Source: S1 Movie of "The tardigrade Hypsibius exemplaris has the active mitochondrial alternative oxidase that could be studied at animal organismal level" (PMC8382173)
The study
The authors ask whether the alternative oxidase (AOX), a mitochondrial enzyme predicted from the genome, can be studied in whole, intact tardigrades. AOX would offer electrons a second route to oxygen, beside the usual cytochrome pathway. They use two inhibitors: KCN, which blocks complex IV of the cytochrome pathway, and BHAM, which blocks AOX.

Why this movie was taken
It illustrates the in vivo toxicity test. Adult, fully active animals (Z151 strain, about 200 µm long, groups of 20) were kept in culture medium at 18 °C and filmed under a stereomicroscope at 45x, with no fluorescent marker. Clips show untreated animals and animals after 45 min in 3 mM BHAM, 1 mM KCN, or both. White text on black names a condition ("KCN + BHAM" is seen); the clip order, and whether text comes before or after its clip, are unsure. Frame interval not given; no clock or scale bar seen.

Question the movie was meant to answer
How do the animals' movement and body shape compare between untreated animals and those given each inhibitor alone or both together?

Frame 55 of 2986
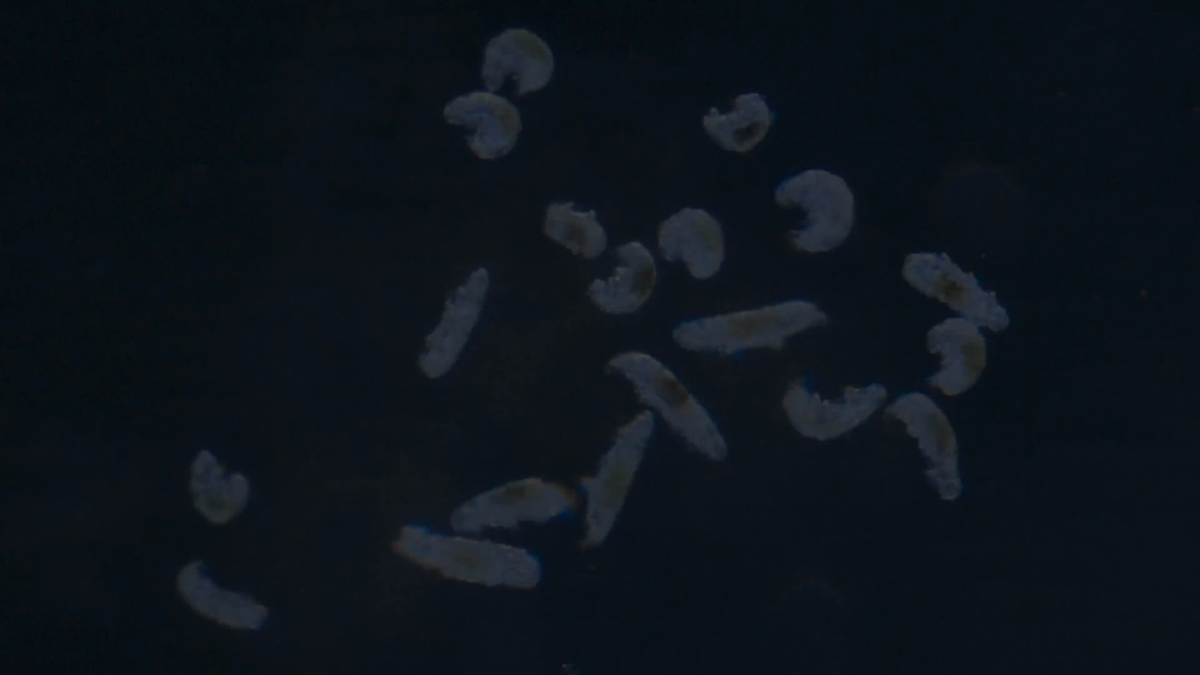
Each *Hypsibius exemplaris* adult here is a tiny hydraulic animal: fluid pressure in its body cavity holds out a flexible cuticle, and slender muscles pull on that cuticle to bend the trunk and move four pairs of clawed legs. Both contraction and ion balance need ATP, most of it normally from mitochondria passing electrons through complexes III and IV to oxygen. AOX would take electrons from ubiquinol straight to oxygen, bypassing those two proton-pumping steps; it would yield less ATP but keep electron flow going when complex IV is blocked. The experiment therefore tests whether animals given KCN depend on a BHAM-sensitive route, with movement and posture as the readout.

About nineteen animals are in view, and they are hydrated and full-bodied, not contracted into tuns. Their postures are mixed: roughly half are curled into a C with the legs on the inner side, so the trunk is flexed ventrally, while others lie extended or gently bent. Brownish material in the mid-body is probably algal food in the midgut. Active tardigrades on a smooth surface also curl and straighten as they struggle for grip, so curling alone does not show poisoning. The condition is not named here, and one frame cannot show whether these animals are moving.

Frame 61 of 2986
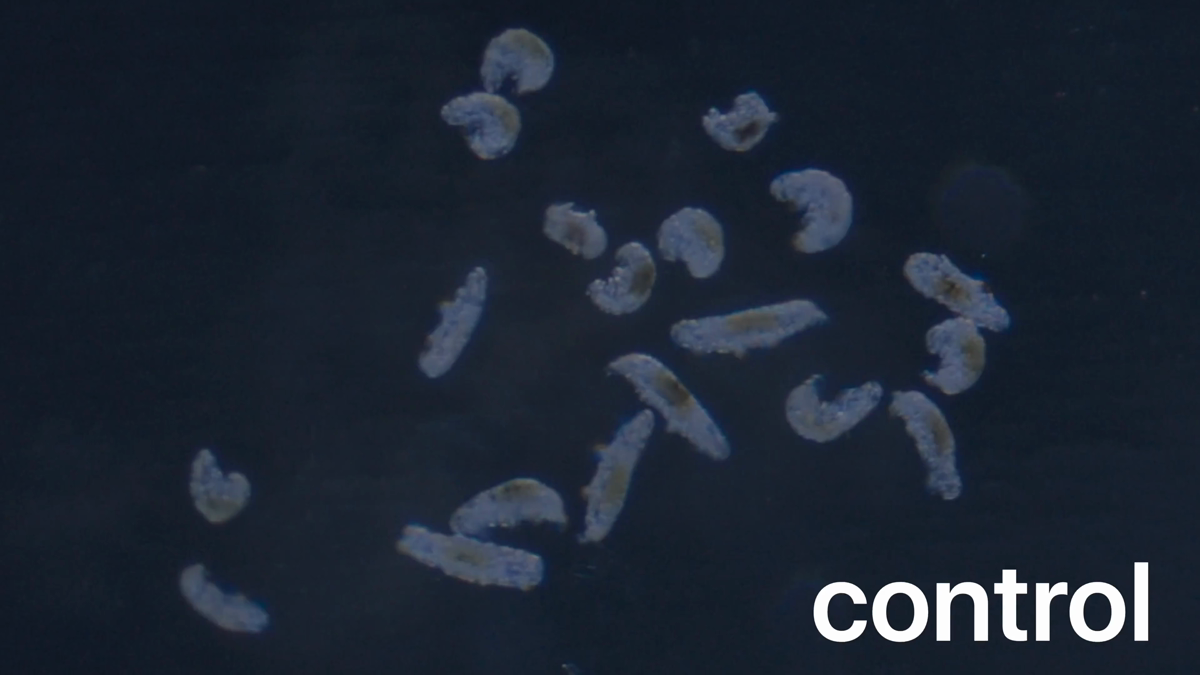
These untreated animals are moving under their own muscle power, with neither respiratory route inhibited: the "control" label now names the clip. Within six frames, an animal in the lower cluster flexes its trunk, drawing one end down and away from its neighbour. The C-shaped animal at the edge of the right-hand group changes the bend of its body ends, and legs shift along several other trunks. Hardly any animal changes place, so the work goes into bending and leg strokes rather than travel, probably because the claws find little grip on the smooth floor.

About half the animals are still curled, which supports the earlier caution: ventral flexion belongs to the normal repertoire here, and the better sign of health is that posture keeps changing. The movement shows that ATP supply is adequate, but not how electrons divide between complex IV and AOX. The overall brightening is a video fade-in, not a change in the animals.

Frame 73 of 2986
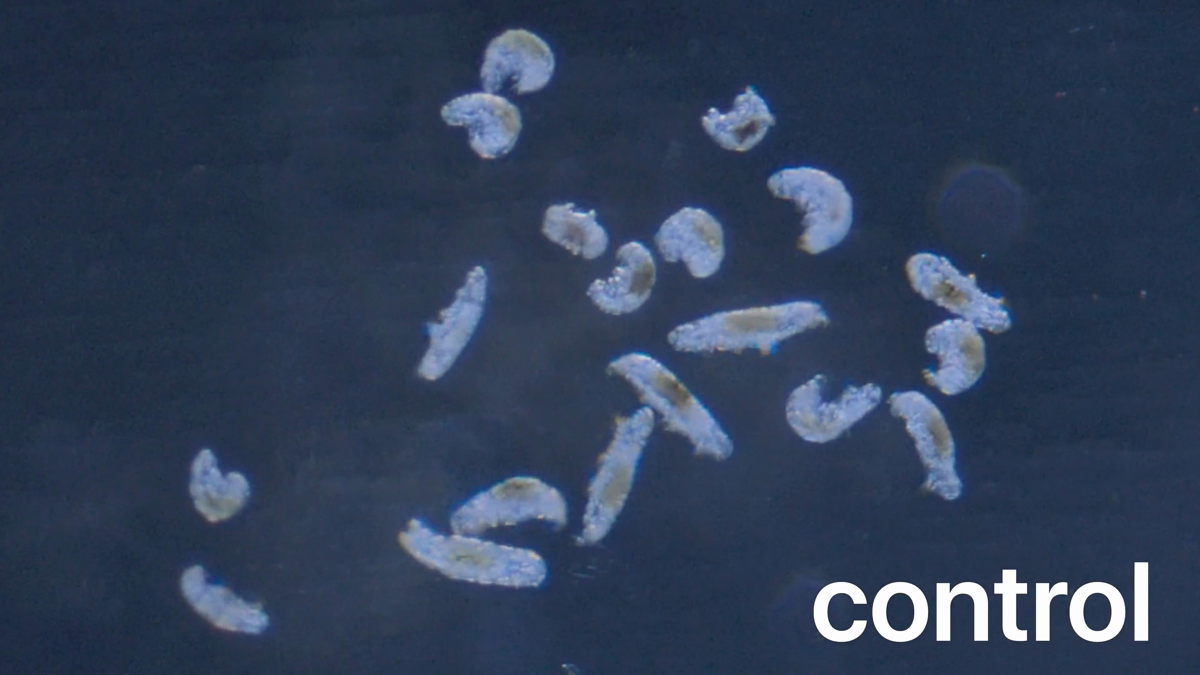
The untreated animals keep stepping in place, each on its own rhythm. The extended animal at the centre of the group changes which feet stand out along its ventral edge, and by the end one mid-body leg projects clearly. The solitary straight animal now shows a leg on its flank, while the C-shaped animal above the central group opens its curl slightly by raising one end. Neighbours make different movements, and some hardly change, so this is muscle-driven activity, not medium flow carrying the group.

In tardigrades generally, thin muscles running from cuticle to leg pull the limb in, and body fluid pressure probably helps push it out again. Trunks here keep their girth while legs move, which fits intact turgor. Leg positions change more clearly than trunk bends in this interval, so legs and trunk both need watching: a treated animal that holds its curl must be watched longer before being called paralysed.

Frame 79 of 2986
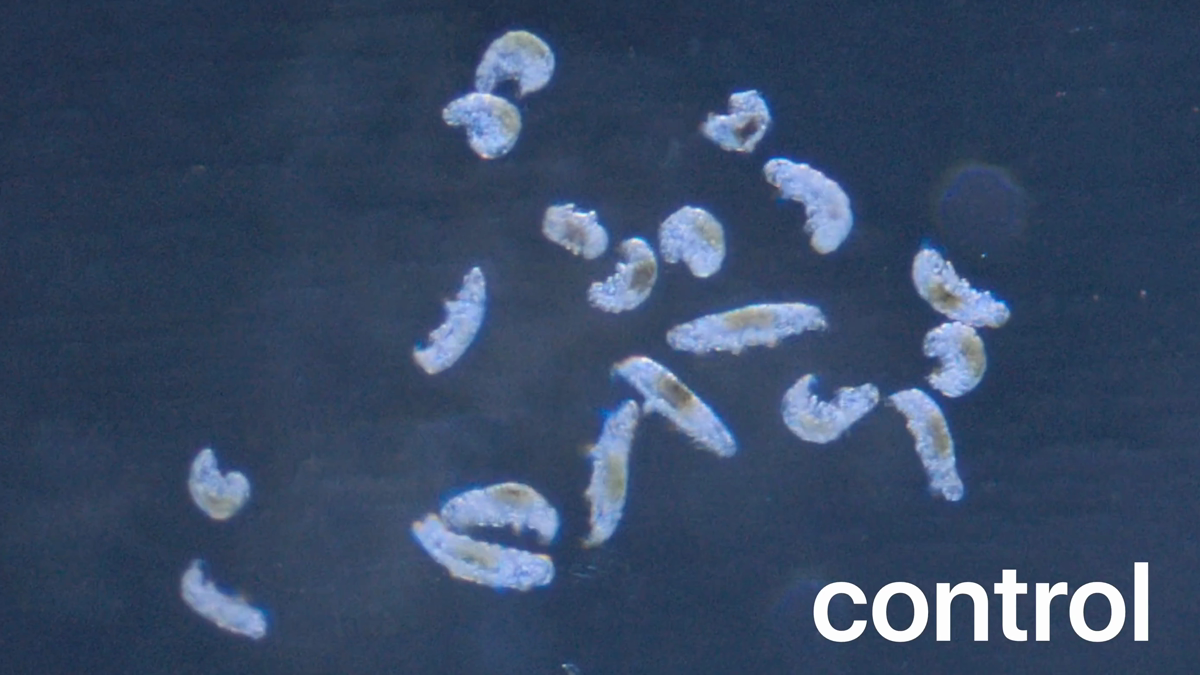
The untreated animals are now bending their trunks as well as stepping, and in opposite directions at the same moment. The solitary straight animal flexes toward its leg-bearing side into a shallow C, while the large C-shaped animal beside the upper right group opens its curl. In tardigrades, ventral longitudinal muscles can produce such flexion; opening probably combines dorsal muscle pull, ventral relaxation and the recoil of a pressurised body.

Legs and trunk also work on different timings. The animal touching the central diagonal one first changes which foot projects, and then swings its upper end away from its neighbour while the other end stays nearly in place, perhaps as a pivot. The long central animal has largely drawn in the mid-body leg that projected earlier. Several curled animals barely change.

Some healthy animals thus rebend their whole trunk within six frames while others pause. A useful comparison must therefore cover the whole group, not one animal.

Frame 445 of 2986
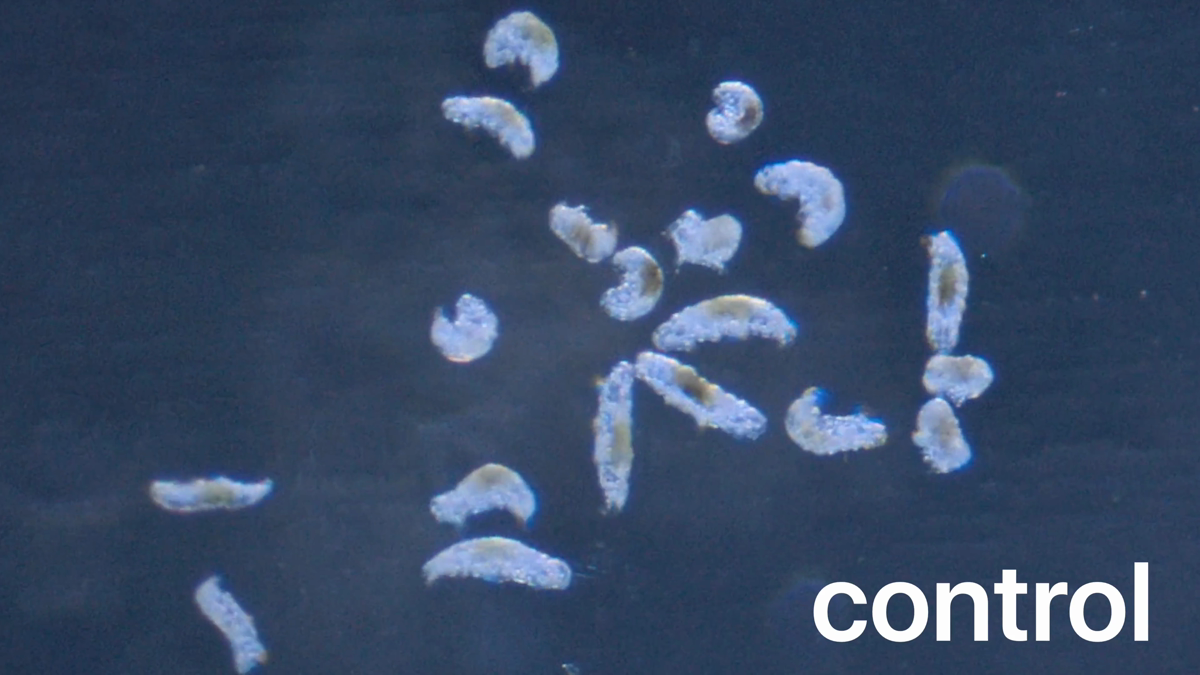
Untreated animals repeatedly curl and straighten, so their postures are passing phases of one motor repertoire rather than fixed states. The small animal at the top of the right-hand group opens from its curl, curls again, straightens and ends curled. The large C-shaped animal below it first opens, then closes and reopens. The uppermost animal of the right-hand trio goes from compact to sharply bent to straight, while the formerly straight solitary animal becomes a compact C.

Such reversals need muscles that relax as well as contract, both of which use ATP, while body-fluid pressure and cuticle recoil probably help re-extend the trunk. Some compact outlines may be animals rolled or seen partly end-on. The lowest animal shortens to a small oval and is long again soon after, so this is not tun formation.

Curled animals that seemed nearly still earlier were mostly between movements. Most animals shift by less than about a body length, consistent with poor grip. Loss of this cycling would be a stronger sign of inhibition than any single posture.

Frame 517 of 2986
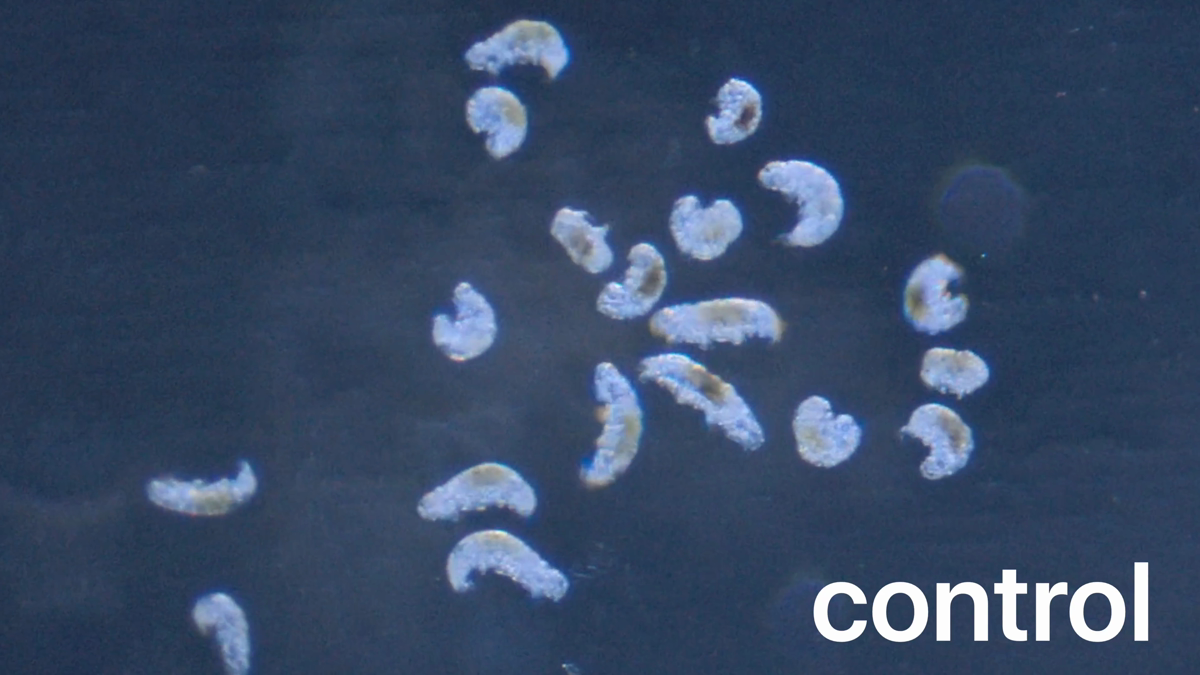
The untreated animals keep alternating flexion and extension without coordinating with one another, so neuromuscular activity is sustained across the control group. The uppermost animal of the right-hand trio deepens its bend in steps, from straight to a tight C, as expected if ventral longitudinal muscles shorten progressively. The animal to the trio's left finishes a similar curl much sooner, then stays compact. Meanwhile, the arched central animal flattens, and the topmost animal opens while its neighbour curls. The large C-shaped animal opens partway and then flexes again.

As the trio's upper animal curls, its dark midgut contents shift from the trunk midline to the convex, dorsal side. It has probably rolled from a back or belly view onto its side as well as flexing, so some apparently straight animals may hide part of their bend. Holding a curl here while neighbours stay active again suggests a pause or sustained muscle tone, not respiratory failure.

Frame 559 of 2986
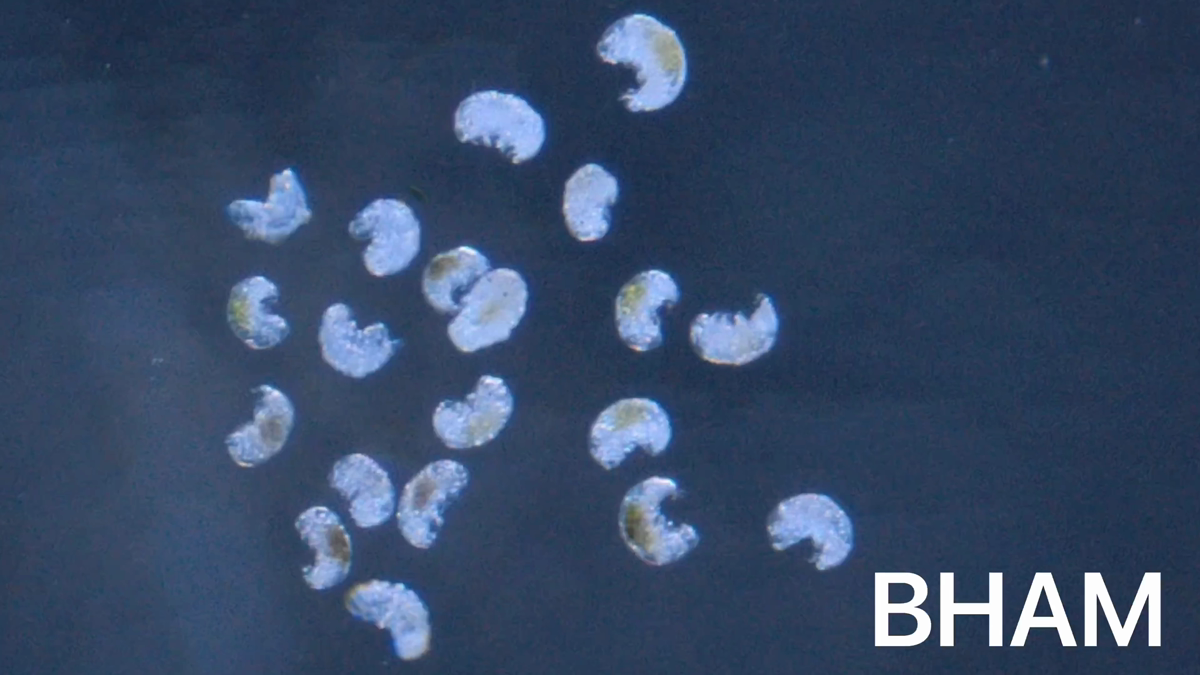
The movie now turns to a different group, about twenty animals treated with BHAM, so the change in posture compares two groups and is not a response caught as it happens. BHAM should block electron transfer from ubiquinol to oxygen through AOX, while complexes III and IV can still pump protons and support ATP synthesis. If the cytochrome route carries most of the flow, these animals should keep moving.

Nearly all are flexed ventrally, with legs on the inner side of the curl, and none lies as straight as the extended central controls did. Their trunks remain full and rounded, which argues against collapse or tun formation. The oval animal overlapping its neighbour is probably curled and seen from its back.

The stronger curling could reflect BHAM acting on muscle or another target, recent handling, poor grip or a chance moment in the cycle. One frame cannot separate a held curl from a passing one; re-opening and leg strokes will be the test.

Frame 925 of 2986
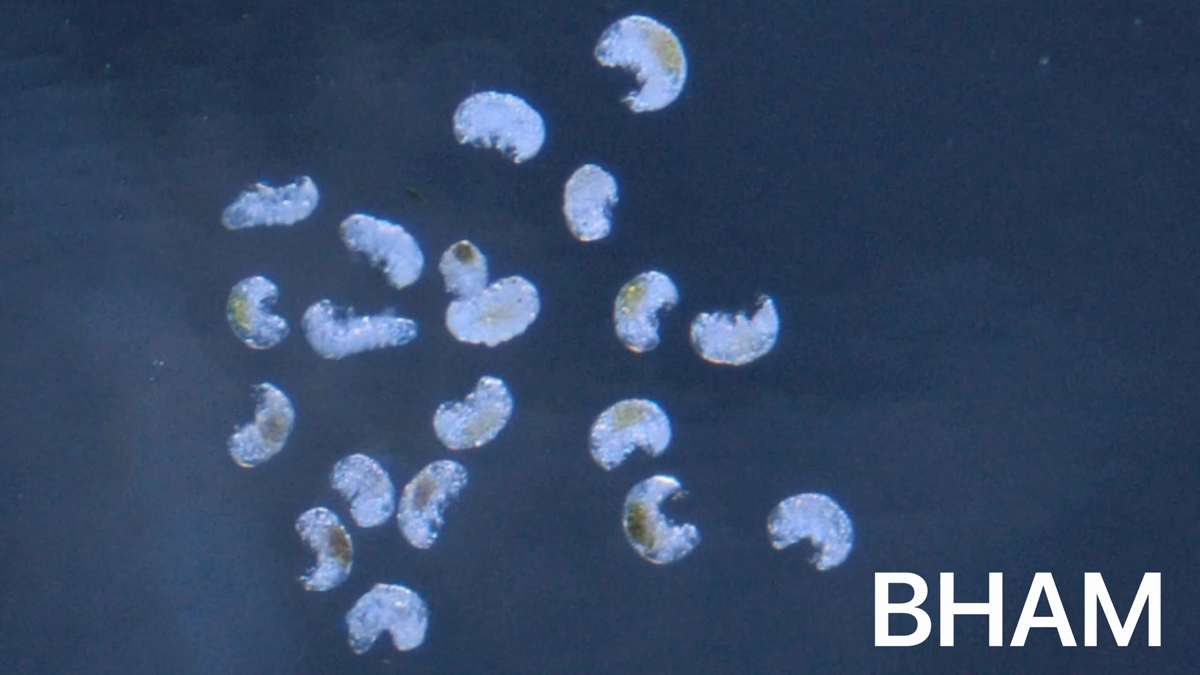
The BHAM-treated animals are not paralysed as a group, but their activity is uneven: about five of twenty rebend or turn strongly, while most hold almost the same curl throughout. The animal at the upper left opens from a sharp bend, closes into a tight C and then straightens. Its neighbour stays curled before opening progressively; the animal below them opens, partly recurls and extends again, and the lowest one alternates too. In the overlapping pair, the dark gut contents move to one animal's exposed end, so it has probably turned; its partner's shift may be partly a push. A few curled animals do much less: the oval one thrusts out a clawed foot and partly draws it back without uncurling, and another in the lower left group repositions one leg.

These animals can therefore still contract, relax and re-extend with AOX presumably blocked, as expected if complexes III and IV supply enough ATP. Small leg strokes are visible where they occur, yet about eleven animals show neither bending nor stepping, whereas every control animal moved. Activity is therefore lower than in controls, assuming equal playback speed, and a chance moment in the cycle is a weaker explanation for the curls. Reduced ATP, a BHAM effect outside AOX, or sustained ventral muscle tone could explain that.

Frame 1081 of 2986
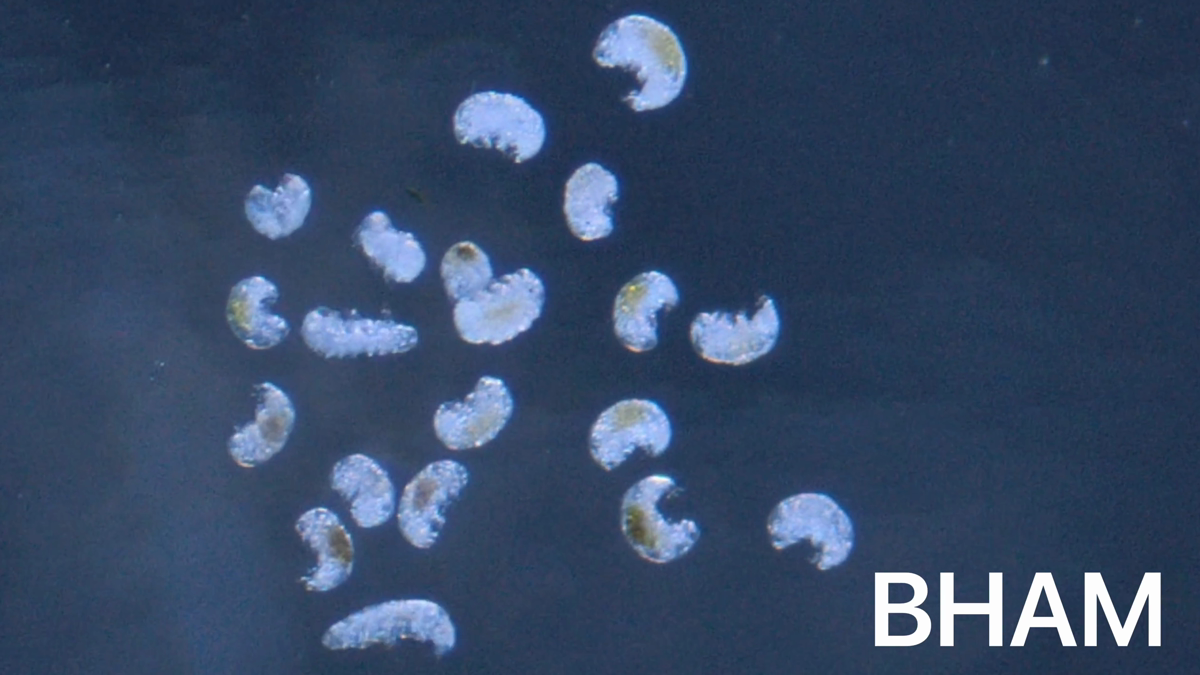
The BHAM-treated group is splitting into a few persistently active animals and a majority that hold their curls. The lowest animal unrolls steadily from a C into a long, nearly straight body, while the upper-left animal does the opposite, shortening and then folding until its two ends nearly meet; its neighbour also draws back from its extended shape into a compact body. The animal below them straightens, and legs now show along both flanks, so it has probably also rolled toward a belly or back view. The larger animal of the overlapping pair turns slightly and regains a bend.

These are largely the same individuals that moved before, whereas about fourteen others barely change. That makes ordinary pauses, which should pass from animal to animal, a weaker explanation. Animals sharing one dose may differ in BHAM uptake, energy reserves or physiological state. The active ones show that blocking AOX, if complete, does not abolish muscle work. The still ones keep rounded trunks, so sustained ventral tone or suppressed activity fits better than collapse, but neither proves energy failure.

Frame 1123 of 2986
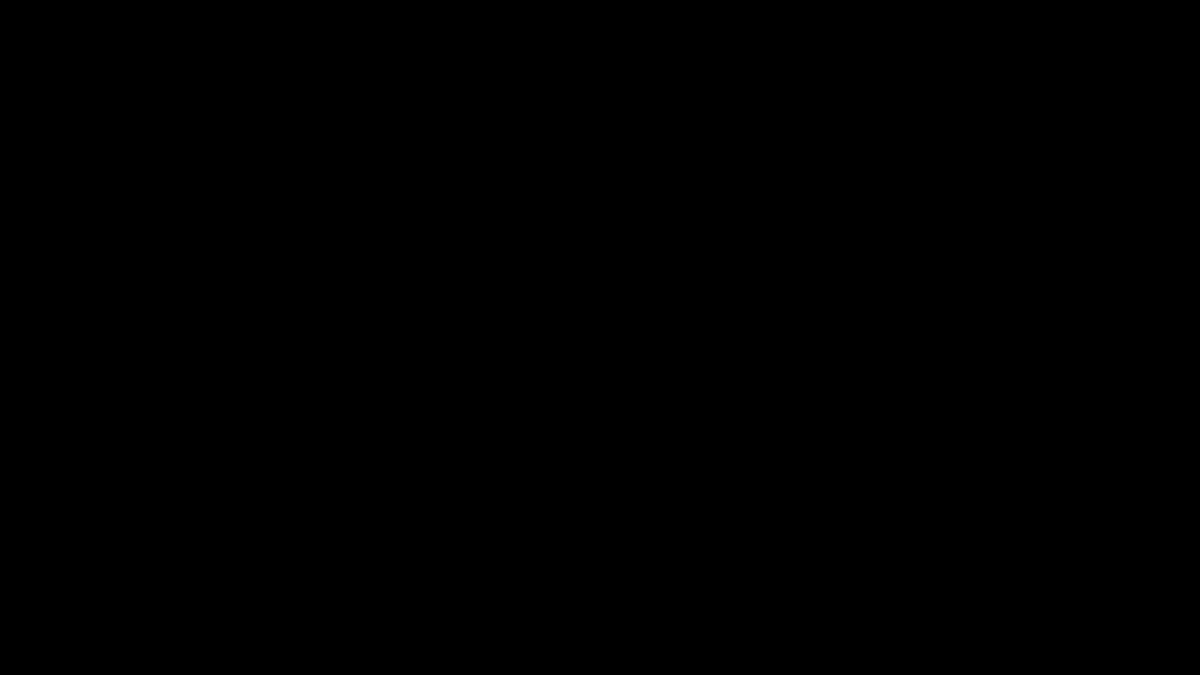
No animals are visible now: the black screen is a break after the BHAM clip, so it says nothing about recovery, paralysis or death. The last view of the BHAM-treated group therefore stands as its endpoint here: full, rounded trunks, most of them flexed ventrally, with a minority still able to straighten and rebend. Those animals were still doing muscle work after 45 minutes in BHAM, which fits the cytochrome route supplying enough ATP, although the movie does not show how completely AOX was blocked.

The informative contrast would be a group with complex IV blocked by KCN. If AOX then carries electrons, complex I could still pump protons, and some movement might persist; adding BHAM should remove it. Movement under KCN alone could also draw on glycolysis or stored ATP, so the combined treatment matters. Failing ion pumps might also let water enter, making limp or swollen bodies worth looking for.

